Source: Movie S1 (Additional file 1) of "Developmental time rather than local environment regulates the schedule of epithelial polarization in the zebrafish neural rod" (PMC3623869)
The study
The authors work with zebrafish embryos, in which the neural tube forms from an initially solid neural rod. They move neural cells between embryos or to other places and ask what governs when the cells acquire apicobasal polarity.

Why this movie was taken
It follows neural cells placed away from their normal surroundings. About 20 to 30 neural plate cells were taken from a labelled donor at 11 hours post fertilization (hpf) and put under the enveloping layer, on the lateral surface of the yolk of an unlabelled host. Three panels show the same cells as maximum confocal z-projections: left, H2B-RFP (red, nuclei); middle, Pard3-GFP (green, a fusion of the polarity protein Pard3); right, the merge. Frames are 5 min apart. The first frame is labelled 13.5 hpf; the caption gives 13 to 19 hpf, while the text describes such imaging up to 22 hpf, so the exact end is unsure. No scale is given.

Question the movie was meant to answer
How do the nuclei and the distribution of Pard3-GFP behave over time in neural cells located outside the neural rod?

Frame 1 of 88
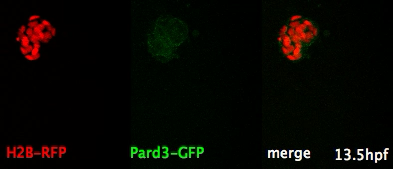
These transplanted neural plate cells sit together as a compact, largely unpolarised clump on the yolk, two and a half hours after they were taken from the donor. H2B-RFP marks chromatin, so it reports nuclear position and will reveal mitoses. Pard3-GFP follows a scaffold that works with Par6 and aPKC to define the apical domain and its junctions.

In the normal zebrafish neural rod, cells from left and right meet and interdigitate at the midline. Pard3 gathers there as many cells divide, and the lumen later opens along that plane. Under the enveloping layer, the grafted cells lack that midline, the opposite side of the neural plate and most of their usual tissue neighbours. The experiment therefore probes whether polarity and its timing need those surroundings, or whether the cells carry enough information themselves.

At 13.5 hpf, Pard3-GFP is weak and spread through the clump, with faint cell outlines and scattered specks but no strong shared focus that would indicate an apical surface. The nuclei are crowded and variously oriented, with no clear common axis. A small nucleus-free gap lies within one lobe, but no Pard3 concentrates there, so it is probably cytoplasm between nuclei rather than a lumen.

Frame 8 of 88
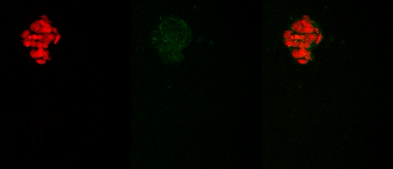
The grafted cells are actively rearranging but have not established a shared apical surface. Over these 35 minutes, to about 14.1 hpf, nuclei change neighbours and the clump shifts from two broad lobes to a rounder mass, then to a broad body with a narrower lobe. Nuclei at the margin stand apart and are drawn back within a few frames, so the cells stay mobile yet cohesive, probably through cadherin adhesion and cortical contractility. Some passive reshaping by the moving yolk or enveloping layer is also possible.

The nucleus-free gap noted at the start closed within one frame, which fits transient spacing between nuclei better than a lumen. Pard3-GFP remains weak and diffuse, and its specks change position without gathering at a common site. A few compact, bright nuclei could be mitotic, but overlap in the projection and 5-minute sampling prevent me from following a clear division. Movement and contact among the cells have therefore not yet been enough to focus Pard3.

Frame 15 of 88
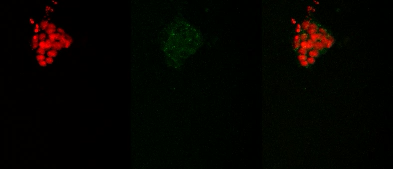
The grafted cells are loosening their packing while Pard3 begins to collect into small, scattered puncta rather than one apical site. By about 14.7 hpf, individual nuclei are rounder and easier to separate, and the clump has become a broad wedge. A ring of nuclei that formed around a central one soon broke up, so it was probably a passing arrangement, not a rosette. Pard3-GFP specks are somewhat sharper and more numerous across the clump than 35 minutes ago. They could be early junctional or cortical clusters where cells touch, or vesicles, but nuclei are not aligned around them.

Small, bright H2B-RFP bodies appeared beyond one edge of the clump, first as a group, then dispersing, with some lying against its margin. They are much smaller than the neighbouring nuclei and carry no obvious Pard3-GFP, which suggests chromatin fragments from dying donor cells, perhaps damaged by grafting. Because some lie at the edge of the field, their origin is uncertain. The main group remains cohesive.

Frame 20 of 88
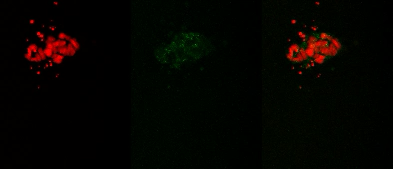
Some of the grafted cells are dying at the margin while the survivors regroup, by about 15.1 hpf, into an elongated body with two lobes. Several large, round nuclei at one edge condensed into short, bright rods and then broke into small H2B-RFP bodies within about 10 to 15 minutes, and the pieces then scattered. A rod alone could be a metaphase plate, but the break-up into many unequal pieces fits apoptosis better. This strengthens the earlier reading of the fragments as donor chromatin, at least for this second group. Grafting damage or missing survival signals could be the cause.

In the smaller lobe, nuclei now ring a gap, but Pard3-GFP is dim there, so it is not yet a convincing lumen. In the larger lobe, Pard3-GFP puncta are brighter, and some lie in a narrow space between nuclei that are elongating at its edge. This may be an early apical focus, though the puncta remain scattered and overlap in projection could mislead.

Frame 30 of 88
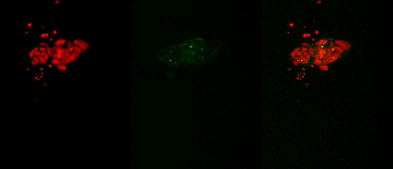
The surviving cells are concentrating Pard3 into fewer, brighter foci in both lobes, but by about 15.9 hpf they still lack a continuous apical surface. In the larger lobe, Pard3-GFP formed short streaks that came and went, and now stands out as a few strong puncta among the nuclei. This fits small junctional clusters merging where cells touch, though vesicles remain possible. Nuclei at the outer end of this lobe have elongated roughly side by side, perhaps an early epithelial shape.

In the smaller lobe, the gap closed within about 15 minutes, so it was not a stable lumen. A bright Pard3-GFP focus or pair of foci has recurred among its nuclei over the last 30 minutes, so each lobe is probably making its own site. Its nuclei gave way to more numerous, smaller bodies, now in a tight cluster. Recent divisions could explain this, but no clear anaphase is visible, and apoptotic fragmentation remains possible.

Some shed fragments persist inside a faint, round Pard3-GFP body, correcting the earlier impression that all lacked GFP: this is probably a dying donor cell's remnant.

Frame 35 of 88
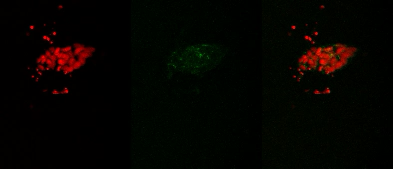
The grafted cells are merging their two lobes into one body, and Pard3 is concentrating in its interior. By about 16.3 hpf the nuclei have closed the cleft, mostly within a 5-minute step, probably as adhesive contacts formed across it. The smaller lobe's compact nuclei stayed together and joined the main body instead of scattering, which weakens the earlier suggestion that they were apoptotic fragments; recent divisions fit better, though no anaphase is clear.

Pard3-GFP foci from the former larger lobe now form a loose central cluster with short streaks, while weaker puncta persist elsewhere. Junctional clusters may be gathering toward a shared apical site, but the nuclei are not clearly arranged around it and no lumen is visible.

Cell loss continues: a nucleus at the margin became ragged, and five minutes later H2B-RFP fragments lay well away from the clump with faint Pard3-GFP. This is probably a dying donor cell being expelled; movement during scanning may have distorted the fragments' shape.

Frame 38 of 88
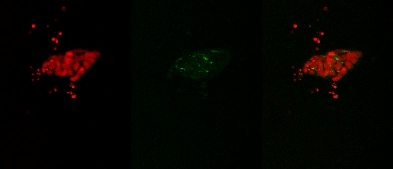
The grafted cells are consolidating Pard3 into several larger interior foci, but by about 16.6 hpf they have not made one shared apical surface. The loose central cluster sharpened over about ten minutes into a strong paired focus, then resolved into separate short streaks, with weaker puncta extending toward the former smaller lobe. The brightest foci lie in narrow spaces between nuclei, and nuclei near them look more elongated, with some lining the margin. This fits junctional clusters joining and being repositioned as neighbours rearrange, perhaps marking small local apical sites, although overlapping depths could create some of this apparent alignment. No lumen is evident.

The merged body has stayed together, which supports stable adhesion. One nucleus bulged from the margin, then lay elongated along the edge, so its cell probably survived and reintegrated. The fragments beyond it regrouped from a strip into a trail, then loose clumps, consistent with separate apoptotic pieces still carrying faint Pard3-GFP.

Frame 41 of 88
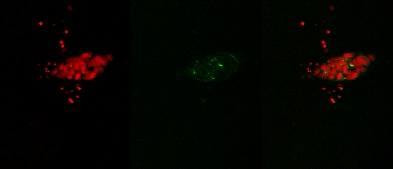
The grafted cells are drawing into a smoother oval while one interior Pard3 focus becomes dominant, by about 16.8 hpf. The short Pard3-GFP streaks persist through the first ten minutes, then one strong, compact streak stands out. It lies at the edge of a nucleus-free gap that has widened among the nuclei. Apical junctional material may be coalescing there while nuclei sit back from the forming apical site, as in other pseudostratified neuroepithelia. The gap could instead be packed cytoplasm or a lumen precursor; without a membrane or lumen marker, and with earlier gaps having closed, I would not call it a lumen.

Polarisation is still incomplete: other puncta remain near the margin, and a faint Pard3-GFP arc marks the far edge, perhaps cortical protein.

The projecting row of nuclei disappeared into the body mostly within one 5-minute step, which adhesion and contractility could explain. The graft also shifted in that step, and about a tenth of its visible H2B-RFP was lost over the interval, so it may instead have tilted or partly left the imaged depth. The apoptotic fragments stay outside, with no clear new death.

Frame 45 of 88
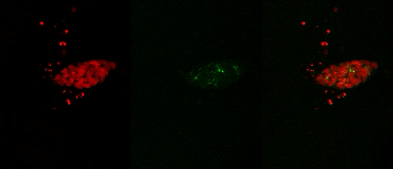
The grafted cells are packing into a smoother, more continuous spindle-shaped body, while their Pard3 remains in several foci, by about 17.2 hpf. The nucleus-free gap filled mostly within one 5-minute step, so the earlier idea that nuclei were holding back from a forming apical site there is weakened, and a stable lumen is unlikely. Nuclei probably moved into the space as neighbours rearranged, although a shift in the imaged depth could also cover a gap in projection.

The dominant Pard3-GFP streak outlasted the gap, so it does not depend on that space. It extended into an oblique line between nuclei, then resolved into a bright pair of puncta. The faint far arc also became more punctate. Junctional clusters are probably still joining and separating along cell contacts, rather than spreading into one apical surface.

The apoptotic fragments persist outside, with no clear new death or anaphase.

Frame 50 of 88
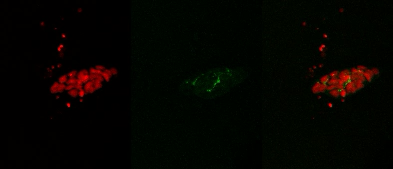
The grafted cells are joining separate Pard3 foci into a longer interior line, their most continuous apical-like structure so far, by about 17.6 hpf. The bright pair and a weaker focus nearer the margin were still separate after ten minutes. A Pard3-GFP strand then bridged them within one 5-minute step and persisted through the next ten minutes. This revises my view that the foci were not yet spreading into a shared surface. Junctional clusters have probably joined along adjoining cell contacts, although the projection could connect foci at different depths.

The line follows a narrow seam between nuclei, which are now easier to separate, as if cells are lining up on either side. The nuclei do not yet point consistently toward it, a second streak remains apart, and no lumen is evident.

A compact, bright nucleus appeared at the margin as nearby fragments became fewer. It could be mitotic, dying or engulfed debris; no anaphase is visible.

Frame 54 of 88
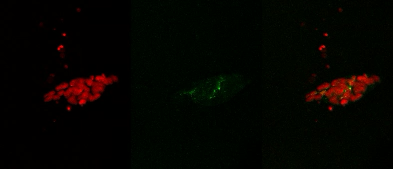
The grafted cells are organising Pard3 around two interior sites, but by about 17.9 hpf neither is a settled apical surface. The main Pard3-GFP line broke into puncta within one 5-minute step, then became a row of foci reaching toward the margin, with one short, strong streak now dominant. The continuity I described earlier was therefore temporary, although the seam itself persists. Junctional clusters are probably still exchanging partners as cells rearrange.

The second Pard3-GFP site briefly branched, as if following a junction among several cells, then stretched toward the tapering end. Elongated nuclei lie in rows on either side of it, so cells may be meeting there across a shared interface. They lie mostly along the seam rather than pointing toward it, however, and no lumen is evident.

The body has lengthened at that end, through cell rearrangement or outside stretching. The compact marginal nucleus stayed bright for 20 minutes without anaphase or break-up, leaving its fate unresolved, while several nearby apoptotic fragments faded or disappeared, possibly cleared.

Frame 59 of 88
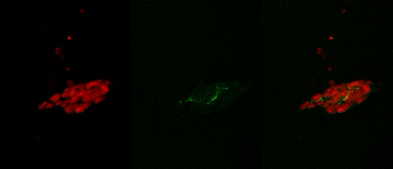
The grafted cells are rebuilding a continuous interior Pard3 line, their clearest shared apical-like interface so far, by about 18.3 hpf. The main row of Pard3-GFP foci stayed punctate for about ten minutes, drew into tighter alignment, then joined within roughly one 5-minute step and persisted into the next frame as a bent line. Its recovery along the same seam after breaking up suggests a lasting cell interface on which junctional clusters come and go. The second site also sharpened into a thin strand between the rows of nuclei at the tapering end, still apparently separate.

Nuclei opened a gap along the lower main line, then partly closed it, so it is probably nuclei drawing back from apical contacts, not an established lumen. At the blunter end, projecting nuclei were drawn in and now curve along the margin, as if packing around an inner surface.

The compact marginal nucleus has lengthened along the edge without anaphase or break-up, so its cell probably survived. The bright apoptotic fragment nearest that edge hardly moved while the graft advanced onto it, so their contact looks passive; engulfment is possible.

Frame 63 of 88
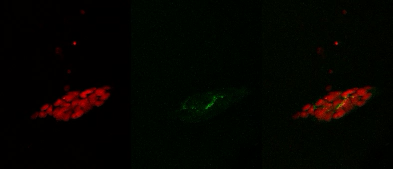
The grafted cells are holding their main Pard3 interface rather than losing it, which makes it their most stable apical-like structure so far, by about 18.7 hpf. The bent Pard3-GFP line stays recognisable for the full 20 minutes and becomes a thicker, beaded strand, whereas the earlier line broke up after about ten. Junctional clusters have probably become better anchored by adhesion between facing cells, although a tilt of the interface could also thicken it in projection.

The second site is less settled: it briefly branches, forms a line reaching toward the main one, then fades into scattered puncta. The two have not clearly joined.

Nuclei at the blunter end curved around a space that then narrowed, and nuclei refilled the gap beside the lower main line. That weakens my suggestion that they were drawing back from apical contacts there; neither space is a stable lumen. The body also lengthens and narrows, through cell rearrangement or outside stretching. One outlying apoptotic remnant fades steadily, probably through degradation or bleaching.

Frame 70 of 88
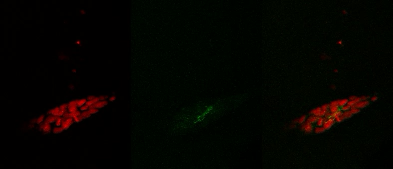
The grafted cells are keeping one central Pard3 interface while the weaker site disperses, by about 19.3 hpf. For about 25 minutes the second site held a short, dim strand pointing toward the main line, about a nucleus length short of it, then faded within ten minutes into faint puncta. The main Pard3-GFP strand stayed strong on its seam, and in the last step its end nearest the former second site opened into a small fork. The fork could mark junctions passing around a cell that has come to lie at the interface, or two edges of a tilted one. No lumen is evident.

Nuclei now lie more clearly on both sides of the seam, though many elongate along the body rather than toward it. The formerly blunter end has tapered, leaving one nucleus just beyond it, so stretching or cell rearrangement continues.

Two short, bright chromatin bars appeared near one end of the Pard3 line and were no longer distinct five minutes later. They may be a division close to the apical interface, as in the normal rod, but I cannot pair them as sister chromosomes.

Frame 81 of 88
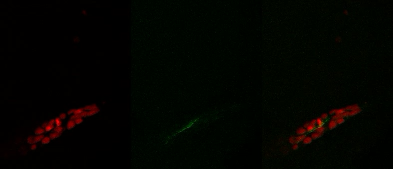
The grafted cells have organised into two facing rows across one continuous Pard3 interface, by about 20.2 hpf, their clearest epithelial-like arrangement yet. Nuclei drew out of the middle over the first 25 minutes to leave a channel. Meanwhile the fork in the Pard3-GFP line closed, and the line straightened and lengthened by about half toward the former second site before dimming somewhat. Cells on both sides have probably aligned their apical ends there, mirror-image fashion, as at the normal rod's midline. The view exaggerates this: visible H2B-RFP fell by over a third, more than single nuclei dimmed, so overlying cells have probably left the imaged depth, and the body may have turned edge-on. The channel is not proof of an open lumen.

One cell probably divided across the interface. A bright chromatin bar on the Pard3 line became two parallel bars within 5 minutes; five minutes later they lay on opposite sides of the line, about a nucleus length apart. This matches the normal rod's midline crossing division, in which each daughter inherits Pard3 at its medial end (PMC2791883). Here the Pard3 line was already present, so this division added cells to both sides rather than starting it. Another bright bar lies beside the line now. The outlying remnants continue to fade.

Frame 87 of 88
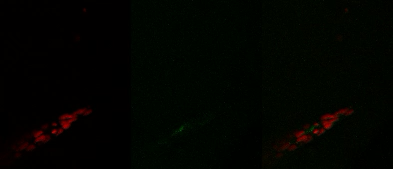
The grafted cells keep Pard3 at the same central interface, but by about 20.7 hpf the visible line has shortened to a beaded focus as the body becomes narrower. Pard3-GFP broke from one line into short parallel strands over roughly 20 minutes, then a compact patch, always in a nucleus-free space with nuclei around it. The strands could be junctions facing across a small apical surface, but no open lumen can be confirmed. H2B-RFP also dims, especially at the end drifting away, so part of the graft is probably leaving the imaged depth. The line's shortening, and the less distinct paired rows, therefore need not mean lost polarity.

The chromatin bar beside the seam probably divided: within five minutes it gave way to two thinner bars, and five minutes later to two small crescents facing each other. Both stayed on the same side of the Pard3 line, so this division would have added cells along one row rather than across the interface. Later, a bright body near the Pard3 focus gave way to smaller pieces on the two sides of the gap. This could be a division across the interface, as in the normal rod, but cell death remains possible.

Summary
The grafted neural plate cells move from a largely unpolarised clump to a cohesive body with a shared interior Pard3 interface, away from the neural rod. At 13.5 hpf, Pard3-GFP is weak and diffuse and the nuclei are crowded without a common axis. Until about 15.9 hpf the cells change neighbours, some marginal cells fragment, probably by apoptosis, and Pard3 gathers into brighter puncta in both lobes. The lobes merge by about 16.3 hpf, probably through adhesion. Interior foci become fewer and stronger and first join into a line near 17.6 hpf. That line breaks up, re-forms along the same seam by 18.3 hpf, and persists, while a weaker second site disperses. By about 20.2 hpf nuclei lie in two rows facing a single Pard3 line that has lengthened and straightened, probably because the cells have aligned their apical ends there. By 20.7 hpf only a beaded patch is visible as the graft leaves the imaged depth. Times assume 5-minute frames.

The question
The movie answers clearly for Pard3 and partly for nuclei. Pard3-GFP goes from diffuse (frame 1) to puncta (30), larger foci (45) and a continuous central line (50, 59, 81), with a patch remaining at 87. Nuclei begin disordered and change neighbours; they end mainly on either side of the Pard3 interface (81, less distinctly 87). Tilting and loss of overlying cells from view exaggerate that order: visible H2B-RFP falls by over a third between frames 70 and 81. Normal midline surroundings therefore seem unnecessary for organising a shared apical-like interface. The timing resembles the intact anterior spinal cord, where Pard3 puncta at 14 hpf become a near-continuous midline line by 17.5 hpf (PMC7774892). One graft without its own control cannot establish that match, nor exclude prior information, signals between donor cells or host cues. No open lumen is confirmed.

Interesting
First, the Pard3 line broke up and returned along the same seam (frames 50–59). Adhesion may preserve an interface while junctional clusters turn over. I am moderately confident, given the projection; imaging membrane, N-cadherin and ZO-1 in three dimensions, with Pard3 photobleaching, would test it.

Second, cells divide at the interface. One chromatin bar on the Pard3 line became two that lay on opposite sides of it ten minutes later (frames 72–74), like a midline crossing division. Another bar gave two probable sisters on the same side (81–83). I am fairly confident of the first mitosis and moderately of its crossing; less so of the second. Both followed the line's formation, so they did not start it, though earlier hidden divisions might have. Faster imaging with a membrane marker, lineage tracing and blocked division would test what the line and rows need.

Third, most clear cell fragmentation preceded the continuous Pard3 line. Loss of damaged or poorly integrated cells might help the survivors cohere, or simply reflect grafting injury. I am fairly confident of death, but a role in polarity is speculative. A caspase reporter, caspase inhibition and grafts into the neural plate would separate these.

